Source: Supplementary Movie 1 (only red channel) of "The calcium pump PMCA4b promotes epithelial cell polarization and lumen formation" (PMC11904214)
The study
The authors silence or overexpress the plasma membrane calcium pump PMCA4b, or express a mutant of it defective in endocytosis, in the human breast cancer cell line MCF-7, and test what the pump does in cell organisation and vesicle trafficking.

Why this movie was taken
It is the live part of a wheat germ agglutinin (WGA) uptake assay. WGA binds sugars on proteins at the outer cell surface and can be internalised and carried through endosomal pathways. The cells here stably overexpress wild-type GFP-tagged PMCA4b, but the GFP channel is not shown; red is WGA only. Cells were given WGA for 10 min, washed, kept at 37 °C for 20 min, then filmed by spinning disc confocal microscopy (40x water-dipping objective) for about 25 min. Single panel; printed clock in min:s, 00:00 to 24:45; 76 frames, about 20 s apart if evenly spaced. The length of the scale bar is not stated. Cell outlines and nuclei are not marked.

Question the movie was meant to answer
Where is the WGA signal in these cells, and does its distribution change over time?

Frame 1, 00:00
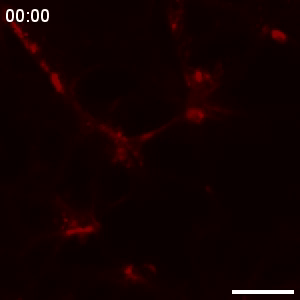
MCF-7 cells are epithelial breast cancer cells that grow in contact with their neighbours and constantly exchange membrane between the surface and endosomes. WGA binds sialic acid and N-acetylglucosamine on surface glycoproteins, so the pulse tagged a cohort of them. In other cells, such cargo reaches early endosomes within minutes, then recycles to the surface or moves on to late endosomes, lysosomes or the Golgi region. PMCA4b pumps calcium out across the plasma membrane. These cells carry extra wild-type pump, and the film asks where the tagged glycoproteins go, although one condition alone cannot show what the pump contributes.

At about 20 min after washing, the labelled glycoproteins are already unevenly distributed. Thin, partly beaded tracks join bright foci and surround large dark areas, probably cell bodies, which suggests that much WGA lies along cell–cell borders and where several cells meet. Small puncta cluster around the central junction and the lower-left focus, as endosomes gathered beneath the membrane would. One compact focus has a dimmer centre, so it could be a small membrane-lined space between cells or a tight cluster of vesicles. Without outlines or nuclei, surface-bound and internalised WGA cannot yet be separated; movement of the puncta may help.

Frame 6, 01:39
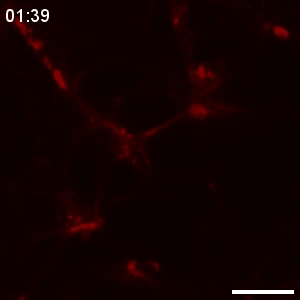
The tagged glycoproteins stay in the same large deposits over these 100 seconds. Any traffic is local shuffling, with no visible net transfer into the dark cell interiors. The beaded track, the elongated deposit on it and the foci where cells appear to meet keep their spacing and roughly their brightness. The whole field shifts together, so this displacement is not cell migration or WGA transport.

Relative to that stable framework, the small puncta beneath the central junction do rearrange: the cluster changes shape and individual spots cannot be followed reliably from one time point to the next. This would fit small endosomes jostling or making short runs, though slight focus changes could contribute. In other cells, endosomes can cross several micrometres within seconds, so fast trips may be missed between images.

The persistence of the larger deposits favours anchored or confined membrane, such as contacts or small lumens, but a stationary endosome cluster remains possible. The focus with the dimmer centre now looks less ring-like, which does not decide between the two.

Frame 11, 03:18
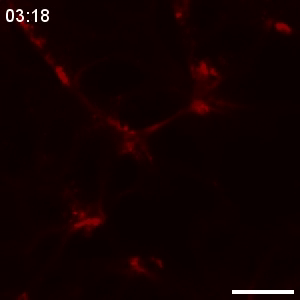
The tagged glycoproteins remain in the same border-like tracks and junctional deposits, now about 23 min after washing, with no visible net movement into the dark cell interiors. A short row of puncta on the track at the central junction keeps its order across these 100 seconds, so some spots can be followed after all. They behave as though held in place, as membrane patches at a contact or endosomes tethered beneath it would be. The looser cluster just below changes outline again and its separate spots merge, consistent with vesicles moving short distances, although a small focus change could also blur them.

A faint arc curving away from the track around one dark area is slightly clearer. It probably marks a cell's edge passing through the focal plane rather than newly delivered WGA. The steady pattern suggests slow turnover of these deposits, but balanced uptake and recycling would look the same.

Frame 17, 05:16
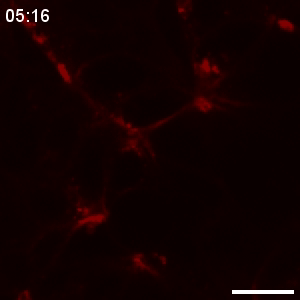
The tagged glycoproteins are still held at the same borders and junctional deposits about 25 min after washing, with no visible net movement into the dark interiors. The row of puncta on the central track keeps its order, which again favours confined membrane or tethered endosomes. Just beneath it, the looser cluster changes shape again and now looks more open, as small vesicles making short moves would.

A faint punctum becomes detectable at the end of the thin arc between the central and lower-left deposits and stays near there over the last 40 s or so. It may be an endosome close to a cell edge, but it is too dim to show where it came from, and a small focus change could have revealed it.

The compact focus at the end of the track looks ring-like again. Its dim centre therefore had not been lost for good, so the earlier fading was probably focal. That keeps a small lumen plausible, though clustered vesicles could give the same profile.

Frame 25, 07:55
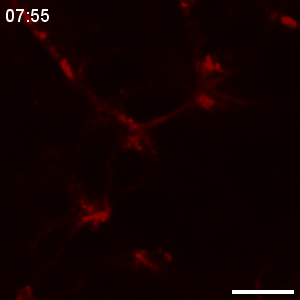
The tagged glycoproteins remain confined to the same borders and junctional deposits about 28 min after washing, and the dark cell interiors gain no visible signal. Retention at these sites therefore still outweighs any net inward transfer detectable in this plane. Even a small isolated punctum beside the track keeps its place relative to the deposits as the field drifts, so it is probably a tethered endosome or a fixed patch of membrane.

Puncta below the central junction and above the lower-left deposit change their grouping slightly without dispersing, consistent with short, confined vesicle movements. The nearby cell-edge arc becomes more hook-like beside the elongated deposit; a small membrane movement or a focal change could explain this.

The compact focus again has a less distinct dim centre, so its ring-like profile remains weak evidence for a lumen. The faint punctum noted earlier on the other arc is no longer distinct, so it cannot be counted as a lasting arrival.

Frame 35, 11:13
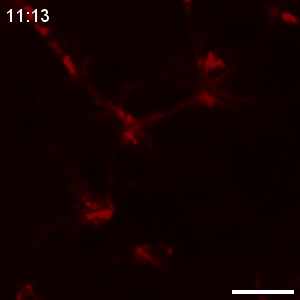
The cells appear to be remodelling their central contact while still holding most WGA-tagged glycoproteins at the same sites, about 31 min after washing. From about 09:00 the central junction shifts gradually toward the elongated deposit on the beaded track, by roughly a tenth of the scale bar. The other large deposits drift slightly the opposite way, so field drift cannot explain it. The track toward the ring-like deposit lengthens correspondingly. Unequal actomyosin pulling or a neighbouring cell changing shape could move such a junction, though neither is visible.

The puncta beneath it travel with the junction and draw into a tighter, brighter cluster, as endosomes linked to that membrane would. Its faint side branch dims, so some of the compaction could reflect tilt or focus. The dark interiors gain no clear signal.

The isolated punctum called probably tethered at 07:55 has since become faint and diffuse, so lasting tethering is less certain; it may have left the focal plane.

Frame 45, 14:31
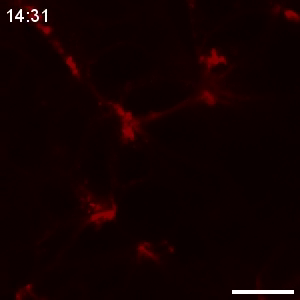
The cells continue to remodel their central contact, so the shift seen at 11:13 was not a brief jolt. While most other large deposits drift one way, the central junction moves the opposite way, ending roughly another tenth of the scale bar closer to the elongated deposit. The pace is about the same as since 09:00, so whatever drives it is still acting. The track to the compact focus stretches only slightly, because the focus now lags behind the general drift. Sustained, unequal tension across the contact or a neighbour spreading would probably produce such gradual movement, but neither is visible.

The puncta beneath the junction still travel with it and now merge with the row above into one dense column, while the small outlying spots fade. The junction also carries about half as much WGA signal again as at 07:55, so this is more than closer packing. Endosomes gathering under the membrane, or more of the folded contact entering the focal plane, would fit; the compact focus dims meanwhile, so tilt remains possible.

The compact focus stays filled, giving no new support for a lumen. The dark interiors still gain no clear signal about 34.5 min after washing, so the WGA-tagged proteins are mostly moving with the contacts rather than visibly leaving them.

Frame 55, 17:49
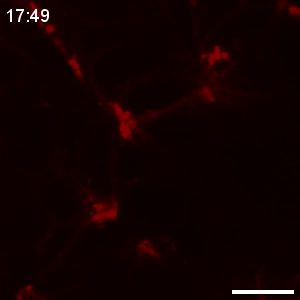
The cells are still remodelling their central contact, and the strain now reaches further along it. While most large deposits, including the elongated one, drift one way, the central junction again moves the opposite way and closes on the elongated deposit by nearly another tenth of the scale bar, at much the same pace as before.

The compact focus now shifts with the junction and slides sideways beneath the deposit beyond it, while the track between them lengthens only slightly. This mechanical coupling would suit a continuous cell–cell border under tension, probably actomyosin-driven, or cells spreading unevenly; local tilt remains possible.

The puncta beneath the junction stay packed in the dense column, whose WGA signal has levelled off, while the compact focus keeps dimming. Those above the lower-left deposit also draw into a short band, as confined endosomes or folding membrane would. A separate faint punctum, in the dark area beside the beaded track, roughly doubles in brightness and keeps its place relative to that track. It could be an endosome collecting label or settling into focus. Otherwise the dark interiors gain no clear WGA about 38 min after washing, so the labelled glycoproteins still mainly travel with these contacts, without visible general transfer inward.

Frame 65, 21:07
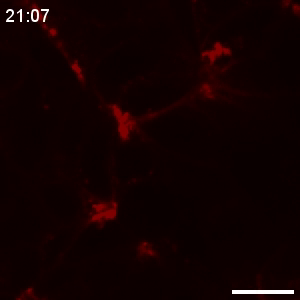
The cells now appear to be deforming as a connected sheet rather than at one contact. Closure continues at its earlier pace, by a little under a tenth of the scale bar, but the moving side has changed: the elongated deposit and the bead string behind it now slide toward the central junction, which hardly moves, as does the lower-left deposit. The approach ends by about 20:30. Across it, the track to the compact focus lengthens slightly, as the focus and the deposit beyond it move away together. Uniform drift cannot produce shortening one way and stretching the other; cells changing shape while adherent to one another probably could, whether pulled by actomyosin or pushed by a spreading neighbour.

Beneath the lower-left junction, the short band thickens and its outlying puncta fade, consistent with local gathering or a focus change. Label on the nearby cell-edge arc draws into a faint punctum by 19:48 that persists there, possibly an endosome. The punctum in the dark area beside the beaded track brightens further without travelling. The compact focus regains a dim centre but is weaker overall, so it remains weak evidence for a lumen. About 41 min after washing, most detectable WGA remains at the contacts, with no general build-up in the dark interiors.

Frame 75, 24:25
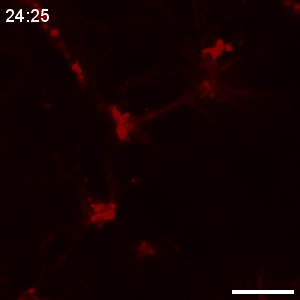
The cells have stopped shortening the central contact. The gap between the elongated deposit and the central junction barely changes, so the tension or spreading that closed it has probably come close to balance along that line. The compact focus and the deposit beyond it still edge away from the junction, by about a twentieth of the scale bar, as fast as before, so the sheet as a whole is not yet at rest.

Within the contacts, labelled membrane regroups locally. The deposit beyond the compact focus has one arm round into a distinct lobe, while the focus, now much dimmer than early in the film, resolves into small puncta. That makes a vesicle cluster or folded membrane somewhat more likely than a single lumen, though focus could contribute. The punctum on the cell-edge arc has brightened and is still there more than four minutes after it formed, flickering from image to image, as a tethered endosome moving in and out of focus might. The punctum in the dark area beside the beaded track also stays put.

About 44.5 min after washing, near the film's end, most detectable WGA remains in border-like tracks and junctional deposits, with no general build-up in the dark interiors. Slow turnover and balanced uptake and recycling remain indistinguishable, and PMCA4b's contribution cannot be judged without a comparison.

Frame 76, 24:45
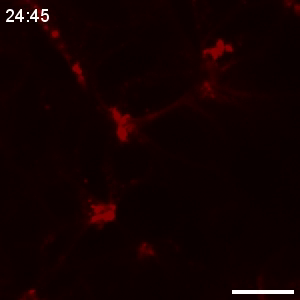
The cells make no measurable change to their contacts in these last 20 s. The central junction, elongated deposit and compact focus keep their spacing, which fits the closed gap seen at 24:25, although so short an interval is a weak test.

The clearest change is at the cell-edge arc above the lower-left junction, where the compact punctum dims to a faint smear. It had dimmed almost as much one image before 24:25 and then recovered, so this is probably flicker rather than departure: a vesicle bobbing through the focal plane, or moving during the exposure, would look like this. The small spot beside the track to the compact focus dims too, which favours a slight focus change. The punctum beside the beaded track stays in place.

About 45 min after washing, the detectable WGA-tagged glycoproteins are still concentrated along probable cell borders and at junctions. Over the film these deposits were reshaped and carried with the contacts, with no general build-up in the dark interiors. Whether they are surface membrane or endosomes just beneath it remains unresolved.

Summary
MCF-7 cells exchange membrane between their surface and endosomes; the WGA pulse tags surface glycoproteins, which can then be internalised, recycled or sorted inward. By 00:00, about 20 min after washing, most detectable WGA already lies in beaded tracks and deposits, probably along cell borders and where several cells meet. Until about 08:00 these sites keep their arrangement while small puncta shuffle beside them. From about 09:00 the cells remodel their contacts: the gap between the elongated deposit and central junction shortens steadily by about a fifth, then stops by about 20:30. At first the junction moves; in the last three minutes of closure the elongated deposit does. The track to the compact focus lengthens modestly until the end. Uneven tension or cell spreading could do this; neither is visible. Meanwhile, loose puncta at the central junction at 05:16 form a dense column, and the junction's WGA signal rises by more than half between 07:55 and 17:49; the lower-left deposit thickens. The compact focus loses about two-fifths of its signal over the film and the bottom deposit about a third, while the field's total stays level. Vesicle clustering, fusion or membrane folding would fit, but slow tilt could shift signal between sites. Large dark areas, probably cell interiors, gain no general signal through 24:45.

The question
The movie answers partly. Most visible WGA is concentrated in border-like tracks and junctional deposits, already at 00:00 and still at 24:45. In the companion film of the same cells with GFP-PMCA4b shown, most foci sit where pump-bearing borders converge, but the beaded track and the lower part of the central column carry little GFP, so they may belong to cells with little pump. The distribution changes locally: dispersed puncta become dense clusters, the elongated deposit's track becomes more discontinuous and an outlying spot beside the bottom deposit fades. No general inward shift or central pool is visible; one punctum inside a dark area beside the beaded track brightens from about 15:00 and stays put, and a few others are fainter or flicker. This film alone cannot separate surface label, subsurface endosomes and small lumens. In the study's PMCA4-knockdown film, WGA outlines cells more evenly and speckles their interiors, but one field each, with unknown display settings, cannot establish an effect of PMCA4b.

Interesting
1. Puncta consolidate at more than one junction (05:16 to 21:07), and the central one gains signal. Endosomes may gather at a shared membrane domain, possibly an early lumen. Confidence is moderate for consolidation, low for a lumen. Z-stacks with Rab11, ezrin and ZO-1 (MCF-7 cells make little podocalyxin [PMC4722710]), plus quenching of surface WGA, would test this; comparing control and endocytosis-defective PMCA4b cells would test the pump's role.

2. One contact shortens (09:00 to 20:30) while a connecting track lengthens (09:00 to 24:25). This could mean anisotropic tension reorganises contacts and carries labelled membrane with them. Confidence is fairly high for the geometry, low for the cause. PMCA4b is known to affect actin organisation in MCF-7 cells [PMC8002435], so a pump effect is worth testing. Film E-cadherin and myosin II, then use laser cuts or myosin inhibition.

3. Fine strands fan out from the compact focus throughout (00:00 to 24:45). They could be interdigitating membrane folds, filopodia or tubular endosomes. Confidence is high that they persist, low on identity. Membrane and actin labels with super-resolution or correlative electron microscopy could distinguish them.

